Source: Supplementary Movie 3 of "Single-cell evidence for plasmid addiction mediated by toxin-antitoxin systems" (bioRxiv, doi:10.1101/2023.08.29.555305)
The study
The authors use live single-cell microscopy of Escherichia coli to test what plasmid-borne toxin-antitoxin systems do to cells. Arabinose switches on the I-SceI enzyme, made from a helper plasmid (pSce), which is meant to cut and remove a mini-F plasmid carrying an I-SceI site.

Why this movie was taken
It belongs to the part on cells carrying a lambda prophage. The printed label reads "lambda EV": MG1655 lambda lysogens with pSce and the empty mini-F vector pNF04, without a toxin-antitoxin insert (the control for the ccd-carrying plasmid). There is no separate caption; identification rests on the file name and label. Single panel: phase contrast in grey, SopB-mNeongreen in green. SopB is a plasmid partition protein, encoded on the mini-F, that binds the plasmid's centromere, so green foci mark plasmid position. Cells are on an agarose pad of MOPS medium with 0.4% arabinose and chloramphenicol, imaged every 15 min; the printed clock runs from 0 to 16 h. No scale is given for the movie.

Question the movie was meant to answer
What happens to the green foci, and to the growth and fate of lambda-lysogenic cells, when I-SceI is induced against an empty plasmid?

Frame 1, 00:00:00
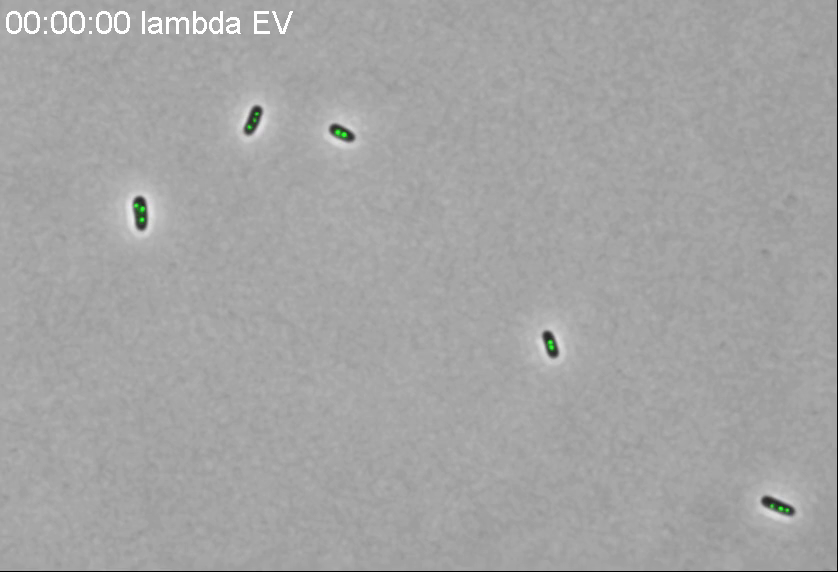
Each of these five *E. coli* cells is a lambda lysogen, with a silent phage genome in its chromosome and a mini-F plasmid that depends on active partition to be inherited. SopB binds the plasmid's centromere, *sopC*, and in other work the SopA ATPase is known to use these complexes to space plasmid copies over the nucleoid, so that both daughters receive at least one. SopB-mNeongreen therefore condenses into a focus wherever one plasmid, or a small cluster, sits.

Arabinose should now induce I-SceI, which cuts the mini-F at its single engineered site. RecBCD normally degrades such linear DNA, and since *sopB* is itself on the plasmid, both its binding site and its source would go. The lysogen adds a sensitive readout: lambda's CI repressor cleaves itself when RecA is activated by DNA damage, so a strong SOS response would end in lysis. With no toxin-antitoxin insert, this strain shows what cutting and plasmid loss do alone.

At time zero the plasmid is still in place: every cell holds about two or three compact foci along its length, with little diffuse SopB. The cells are short, separate, phase-dark rods, so they are intact, with no filamentation or lysis.

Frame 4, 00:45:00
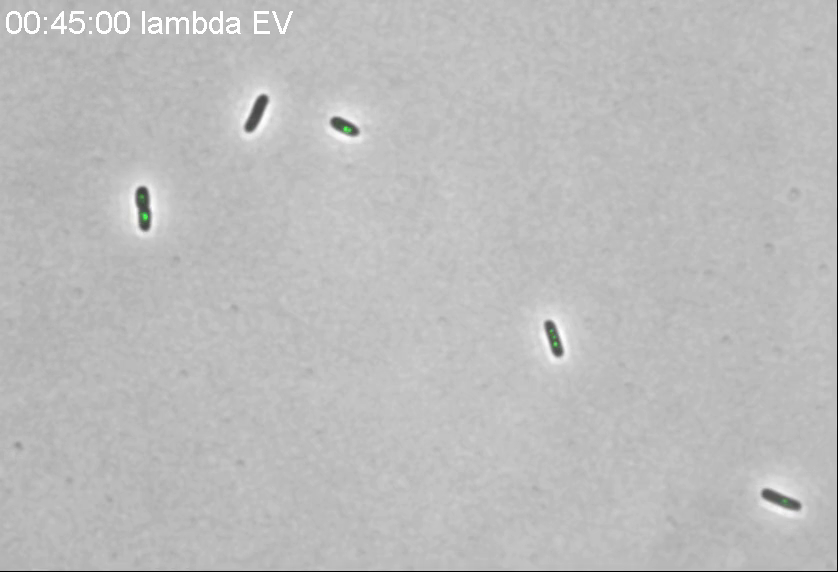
I-SceI cutting is now probably removing the mini-F, in some cells sooner than others. Foci still number three at 15 min in the cell that loses them first, then fall to one at 30 min and none at 45 min. That cell has not divided, so its plasmids were not partitioned into a sister; destruction of the copies, probably by RecBCD after cutting, fits best. SopB freed from *sopC* would disperse through the cytoplasm, too dilute to show here. Bleaching alone should dim all cells alike, yet two neighbours keep a bright focus. The other cells are at different stages: one has a single weak focus left, another several dim ones, though merging or focal shifts could alter these counts.

The host is not visibly hindered. The rods have elongated, and one is constricting at midcell with a strong focus in one half and a faint one in the other. None has lysed, but this is too early to exclude prophage induction.

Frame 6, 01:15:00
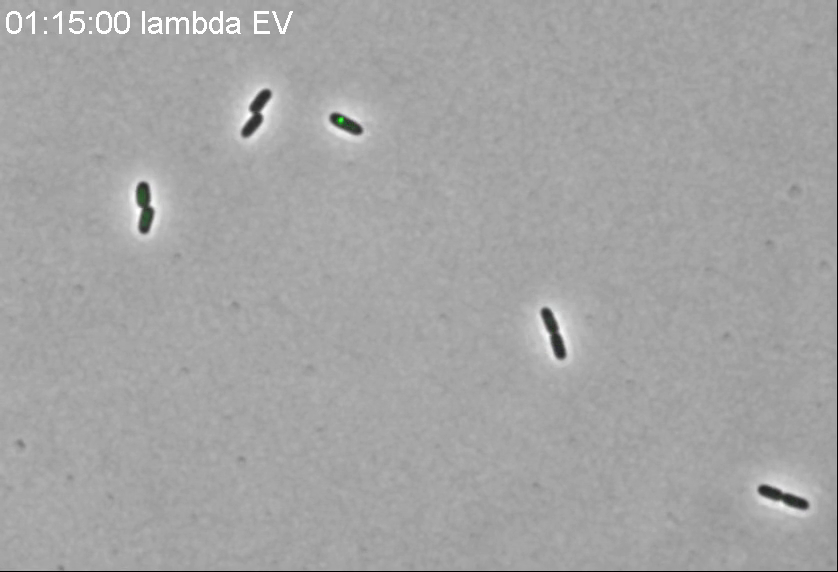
I-SceI has now apparently cleared the mini-F from four of the five original cells, and losing it does not stop them dividing. The constricting cell lost the foci in both halves by 01:00, leaving an even SopB haze in each that keeps much of the cell's signal. This is the dispersal proposed earlier: SopB outlives its *sopC* scaffold and spreads out, perhaps partly over the nucleoid through nonspecific DNA binding. Another cell kept about three foci until 01:00 and had essentially none at 01:15, so its copies went within one interval, before its halves separated. Cutting therefore probably outpaces plasmid replication. Only a trace of haze is left in that cell, roughly a tenth as bright, perhaps because it held less SopB and the dispersed remainder is near the display limit.

The first cell to lose its foci has divided into two hinged daughters, and the other focus-free cells are constricting or newly divided. Division argues against strong SOS, in which SulA would block FtsZ, and no cell has lysed. The remaining cell still holds a bright focus, so its plasmid persists, and it has lengthened without visibly constricting.

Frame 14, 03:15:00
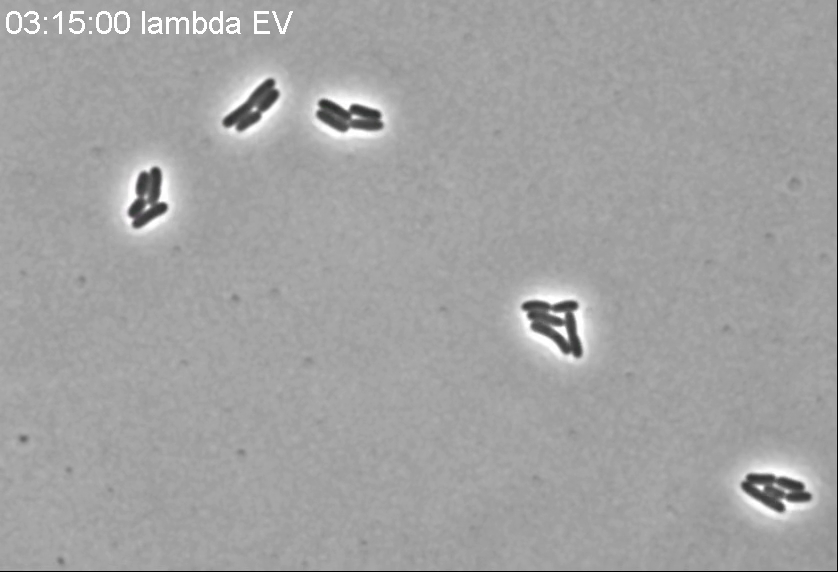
The last plasmid-bearing lineage now loses its mini-F, leaving no SopB focus in any of the five microcolonies. Its single bright focus had resolved into two or three along the cell by 01:30, so it was probably a cluster that SopA then spread out, though replication could have contributed. By 02:00 one daughter kept two foci and its sister had none. Cutting in that half, or failed partition, could explain this. The remaining foci vanished between 02:15 and 02:30 without a division, which favours cutting, and left only a faint trace of dispersed SopB. Late loss probably reflects cell-to-cell variation in I-SceI level.

In the lineage with dispersed SopB, the haze holds nearly steady until 01:45, then drops about tenfold by 02:45 and is gone by 03:00. Cell area grows only about 1.5-fold over that hour, so dilution by growth cannot account for the fade alone. Proteolysis of SopB or bleaching probably adds to it, and a display cutoff may make the final loss look steeper than it was.

Plasmid-free cells keep growing and dividing, reaching about four to six per microcolony. None has lysed or formed a long filament, so there is still no sign of prophage induction.

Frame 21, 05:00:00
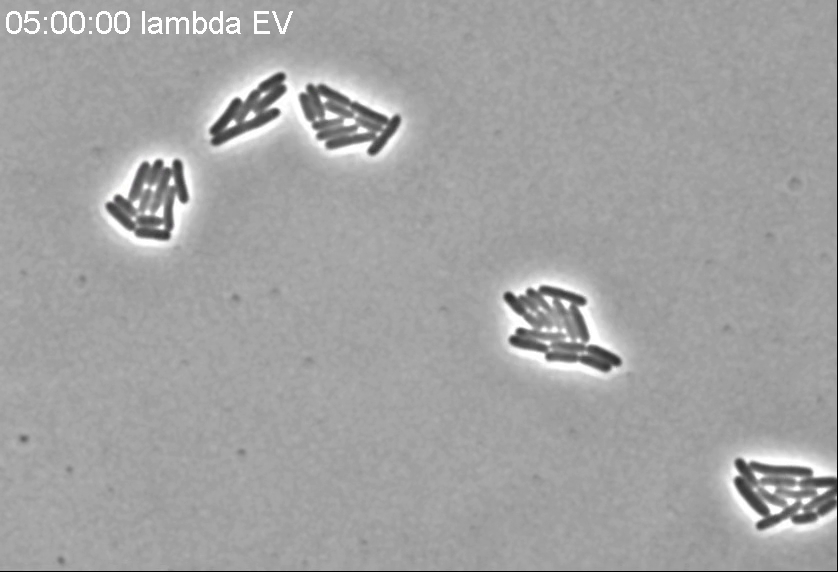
The plasmid-free lysogens are now simply proliferating, and with no SopB focus reappearing in any microcolony, loss of the mini-F looks permanent. Growth on chloramphenicol suggests that pSce is retained, so I-SceI is probably still being made. The *E. coli* chromosome is known to lack its site, which would leave the enzyme nothing to cut and RecA no break to sustain SOS.

Four microcolonies, including the one at the field edge, expand 2.6- to 2.9-fold in area over this interval, and the three wholly in view reach about 10 to 13 cells. The fifth, descended from the first cell to lose its foci, not quite doubles; it holds four cells for most of the interval and reaches about six. Its cells therefore elongate more slowly, and one long undivided rod suggests a mild division delay as well. The cause is not reported here: transient stress after cutting and ordinary variation both fit.

No cell has lysed; the paler crowded interior cells reflect overlapping phase halos. The last focus vanished about two and a half hours ago and the earliest more than four, longer than a typical lambda lytic cycle. In the matching *ccdAB* lysogen movie, cells are already filamenting and breaking into granular debris by this clock time, and nothing here resembles that. Cutting this plasmid therefore probably did not trigger the prophage.

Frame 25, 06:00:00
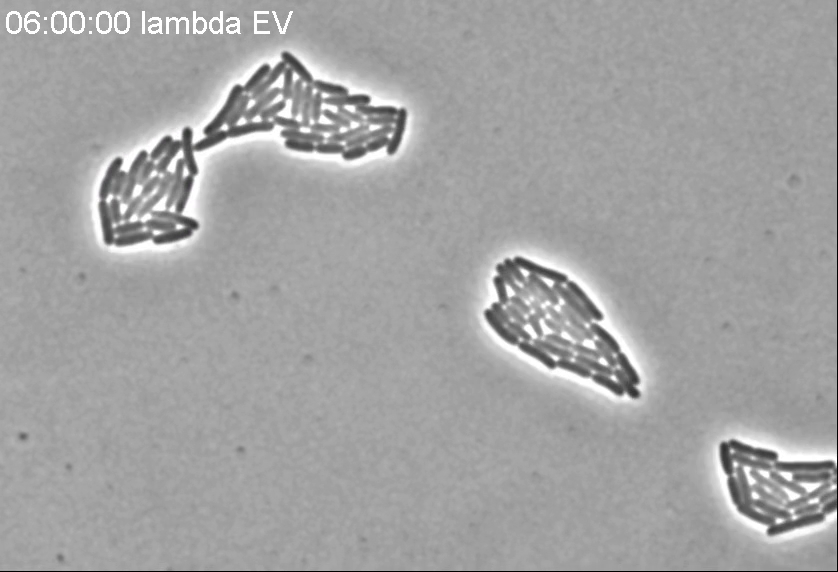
The plasmid-free lysogens are in steady growth, elongating and splitting at midcell with no sign that earlier cutting left lasting damage. The larger microcolonies fully in view about double in area in this hour, which puts their doubling time at roughly an hour, faster than in the first hours after plasmid loss. The lagging microcolony goes from about six cells to ten or so and grows about 1.7-fold in area. It has therefore recovered much of its growth rate but is still a little slower than the rest. One of its long outer cells divides by 05:15, and its outer daughter appears to divide again by 06:00.

As rods lengthen, they push their neighbours outward and align side by side. This growth pressure joins the lagging microcolony to its neighbour by about 05:45 and brings one of its cell tips against a third by 06:00.

No SopB focus returns, and no cell visibly lyses or filaments. The bright gaps are imperfect packing between rods, not ghosts of lysed cells. The prophage therefore still appears silent, presumably held by intact CI.

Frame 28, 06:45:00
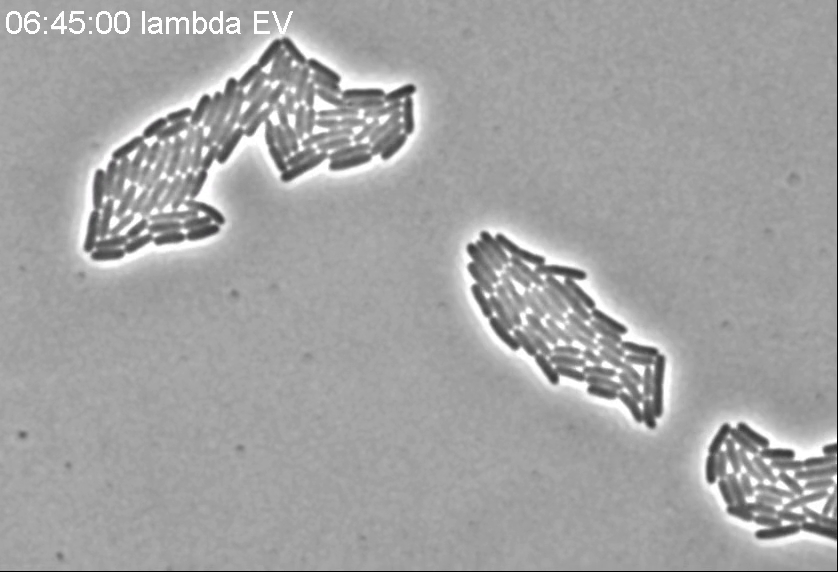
The plasmid-free lysogens keep growing exponentially, and their expansion now fuses three microcolonies into one continuous sheet. At 06:00 the lagging microcolony touched its second neighbour through little more than a cell tip. By 06:30 the rods at this junction divide and slide alongside one another, and by 06:45 they form a bridge several cells wide, aligned with that neighbour's interior. Elongating rods in a confined monolayer are known to align this way because parallel packing relieves crowding. Where pressure meets a free edge, cells swing outward instead, as at the corner of the first-joined microcolony that faces the notch and at the tapered end of the separate central one.

All the microcolonies gain cells at a pace consistent with the earlier doubling time of about an hour, including descendants of the lagging cell. Cells remain short and intact and no SopB focus returns, so there is still no sign of SOS filamentation, prophage induction or renewed plasmid maintenance.

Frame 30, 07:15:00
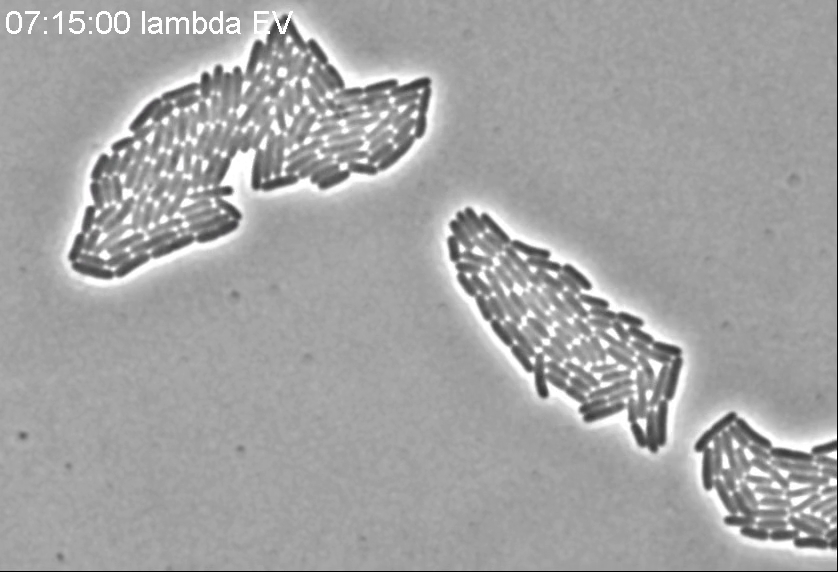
The plasmid-free lysogens keep up their growth, and the fused sheet now turns much of it into closing its own internal spaces. Rods around the bridge elongate and divide until the junction is many cells wide, and the open triangles between differently aligned groups shrink to small gaps. The notch beneath the bridge narrows as cells advance from both sides. Growth within the crowded interior therefore does not visibly stall, and the separate central microcolony expands by roughly 40% in half an hour, as a doubling time near an hour predicts.

Some edge cells yield to this pressure by pivoting. One on the flank of the central microcolony swings outward by 07:00 and still projects at 07:15, probably because neighbours push on it unevenly while the free side offers little resistance.

No SopB focus returns, and no cell visibly lyses or filaments. Nearly five hours after the last focus disappeared, several generations of descendants remain healthy, making delayed prophage induction from the original cutting increasingly unlikely here.

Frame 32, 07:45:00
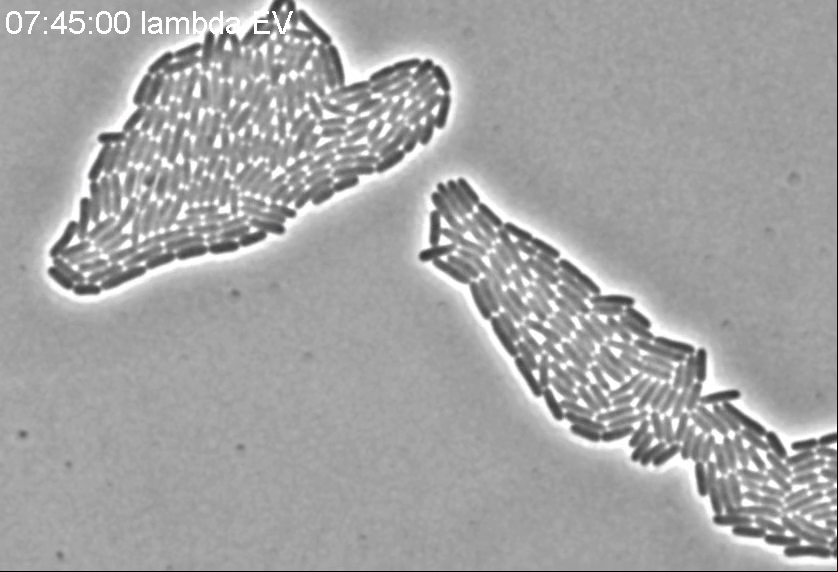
The plasmid-free lysogens keep dividing, and their growth now fuses the remaining colonies. In the large sheet, rods on both sides of the notch lengthen and slide together. By 07:30 only a small gap remains behind a cell lying across its mouth, and by 07:45 the outer margin there is continuous. The central and field-edge microcolonies, still narrowly apart at 07:30, meet by 07:45 as cells in the tapered end multiply and fan out into shorter rods.

Edge cells also reorient under this pressure. The pointed corner of the sheet that faces the central colony becomes a rounded lobe rimmed by rods lying along the border. The cell that had pivoted from the central flank is drawn into the advancing edge, while another now projects near that colony's far end. Mechanical pushing is enough to explain this; no motility is needed.

Inside the large sheet a single round, phase-dark dot appears at 07:30 and persists at 07:45. It is narrower than a rod is long, so it is probably one cell tipped up out of the plane where crowding is greatest.

No SopB focus returns more than five hours after the last disappeared, and no lysis or filamentation is visible, so the prophage still appears repressed.

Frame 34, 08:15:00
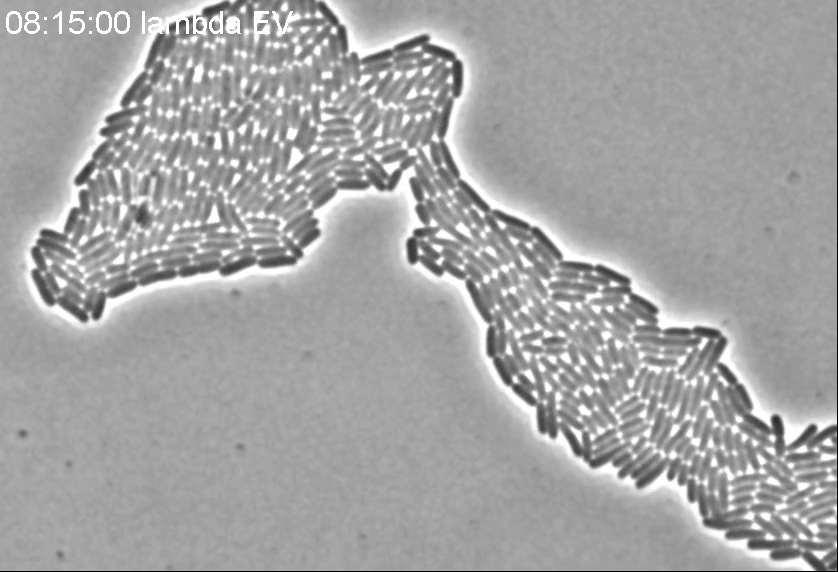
The plasmid-free lysogens keep growing, and descendants of all five founders now form one connected sheet. The central colony's tapered tip is still narrowly separate from the large sheet at 08:00, but its rods press against the sheet's lobe by 08:15. At the older junction with the field-edge colony, the waist fills as cells divide and line up side by side across it, and the rod that projected there is drawn into the border by 08:00. On the large sheet's outer flank, rows of end-to-end rods lengthen and slide past their neighbours, so a block of cells now protrudes.

Crowding also begins to push growth out of plane. Near the dot seen at 07:30, dark rods lie obliquely across their neighbours by 08:00, and the spot is larger and darker at 08:15. These are probably cells tilting or riding over others, since a lysed cell would lose its phase contrast.

SopB foci remain absent, and no lysis or filamentation is visible, so the prophage still appears repressed.

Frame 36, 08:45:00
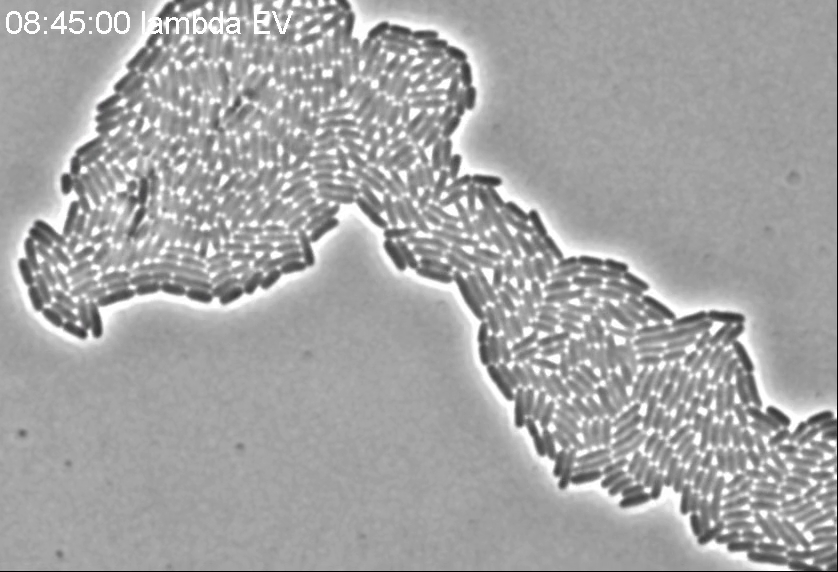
The plasmid-free lysogens have grown crowded enough that the largest patch now builds a second layer. The dark spot in its interior resolves into two distinct rods and a dot by 08:30, and by 08:45 it is a short row of several dark rods. A second such site, faint at 08:15, also darkens. This supports the earlier guess of cells riding over others: dying cells would not be expected to lengthen into a row of intact rods. In other *E. coli* colonies under agarose, compression builds toward the interior until it overcomes the forces holding cells flat (PMC4208374). The smaller central colony shows no such rods, consistent with lower internal pressure.

At the edges, growth still spreads in plane. The new contact between the central colony and the large sheet widens from a few cells to a broad junction, where rods align into curved rows around the notch.

SopB foci remain absent and no cell visibly lyses or filaments, so layering probably reflects healthy growth with the prophage still repressed.

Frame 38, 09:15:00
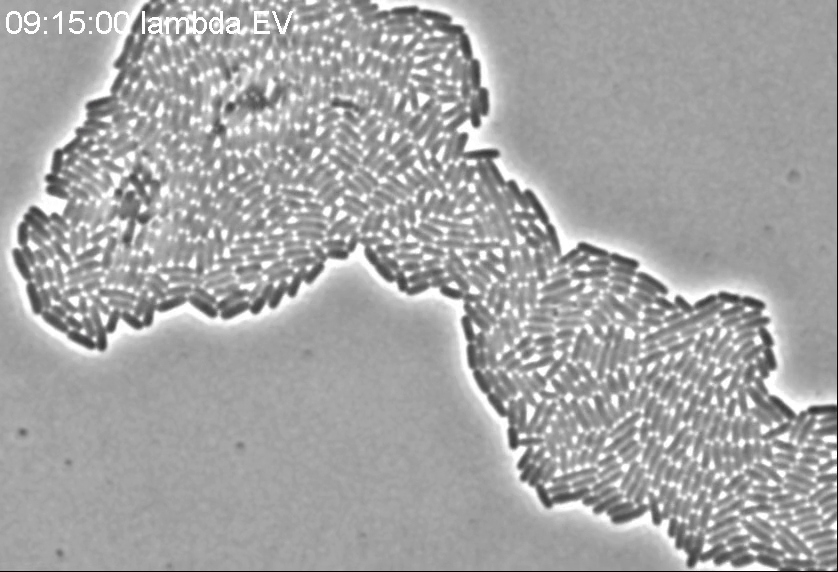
The plasmid-free lysogens now grow out of plane more strongly, with the second layer spreading from its two starting sites. The rows of dark rods seen at 08:45 branch by 09:00 and become compact clusters by 09:15, darker because overlapping cells add phase delay. They seem to enlarge faster than an hour-long doubling time would allow, so more cells are probably being squeezed up from below as well as dividing there. A third dark rod appears toward the older junction by 09:15. The smaller central colony shows only a faint spot, which may be an early lift.

At the large sheet's lower margin, rods that lay end to end along a smooth border become a jagged row of tilted cells. Lengthening rods probably compress this chain until it buckles at the joints between cells. The bridge to the central colony also widens.

SopB foci remain absent and no cell visibly lyses or filaments, so the prophage still appears repressed.

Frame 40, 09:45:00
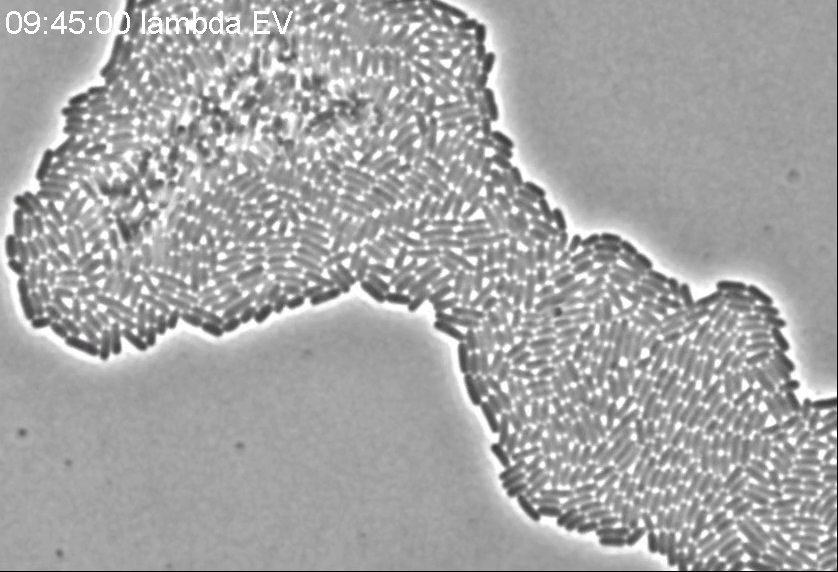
The plasmid-free lysogens' separate second-layer patches now merge into a band across the large sheet's interior. By 09:30 the lone dark rod near the older junction has become a cluster close to the largest patch, while the patch nearer the outer flank is still apart; by 09:45 lifted cells bridge the gap. Such rapid filling again suggests that new cells are being squeezed up between the patches, besides division within them. In the central colony, the faint spot darkens by 09:30 but stays a single round dot, probably one cell tipped on end and seen along its axis, with no layer yet spreading from it.

At the margins growth remains in plane: cells fill the cleft in the large sheet's outer flank, and the rod projecting beside the bridge is drawn into a smoother border by 09:45.

SopB foci remain absent, and no lysis or filamentation is visible in the monolayer. Overlap inside the band now hides individual outlines, so an isolated lysis there could be missed.

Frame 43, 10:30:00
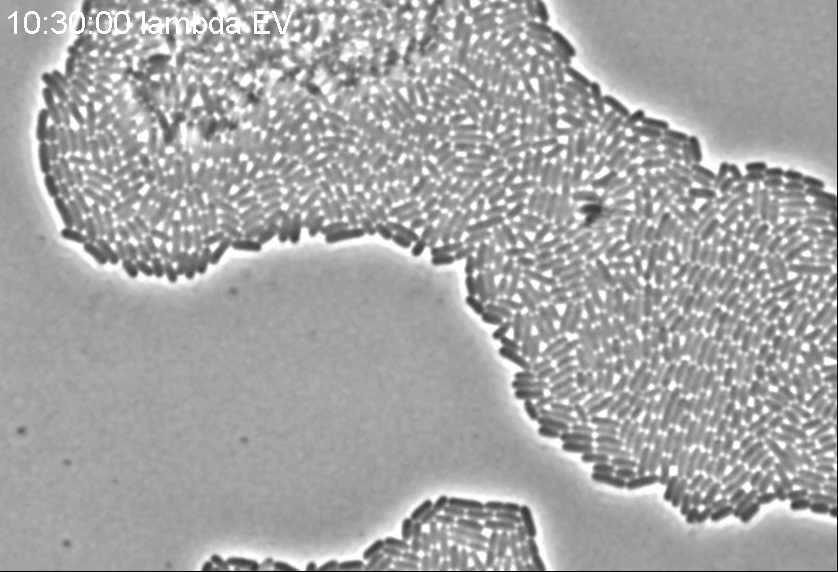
The central colony of plasmid-free lysogens now starts its own second layer, after the larger sheet, as expected if layering depends on pressure building with size. Its tipped cell remains a single dot until 10:00, then a small knot of dark rods replaces it by 10:15 and a few lie side by side by 10:30. This supports the earlier reading of an upended cell. Such a cell is probably squeezed up and then topples and divides on the layer below, while neighbours may follow it.

In the large sheet, the lifted band broadens toward the outer flank and becomes patchier. At the margins, growing rods fill the clefts at both junctions, turning the bridge's stepped lower border into a smooth arc.

A field shift by 10:30 reveals another colony of short, intact rods without foci, but its earlier history is unseen. No SopB focus, filament or clear lysis appears elsewhere, so the prophage still seems repressed.

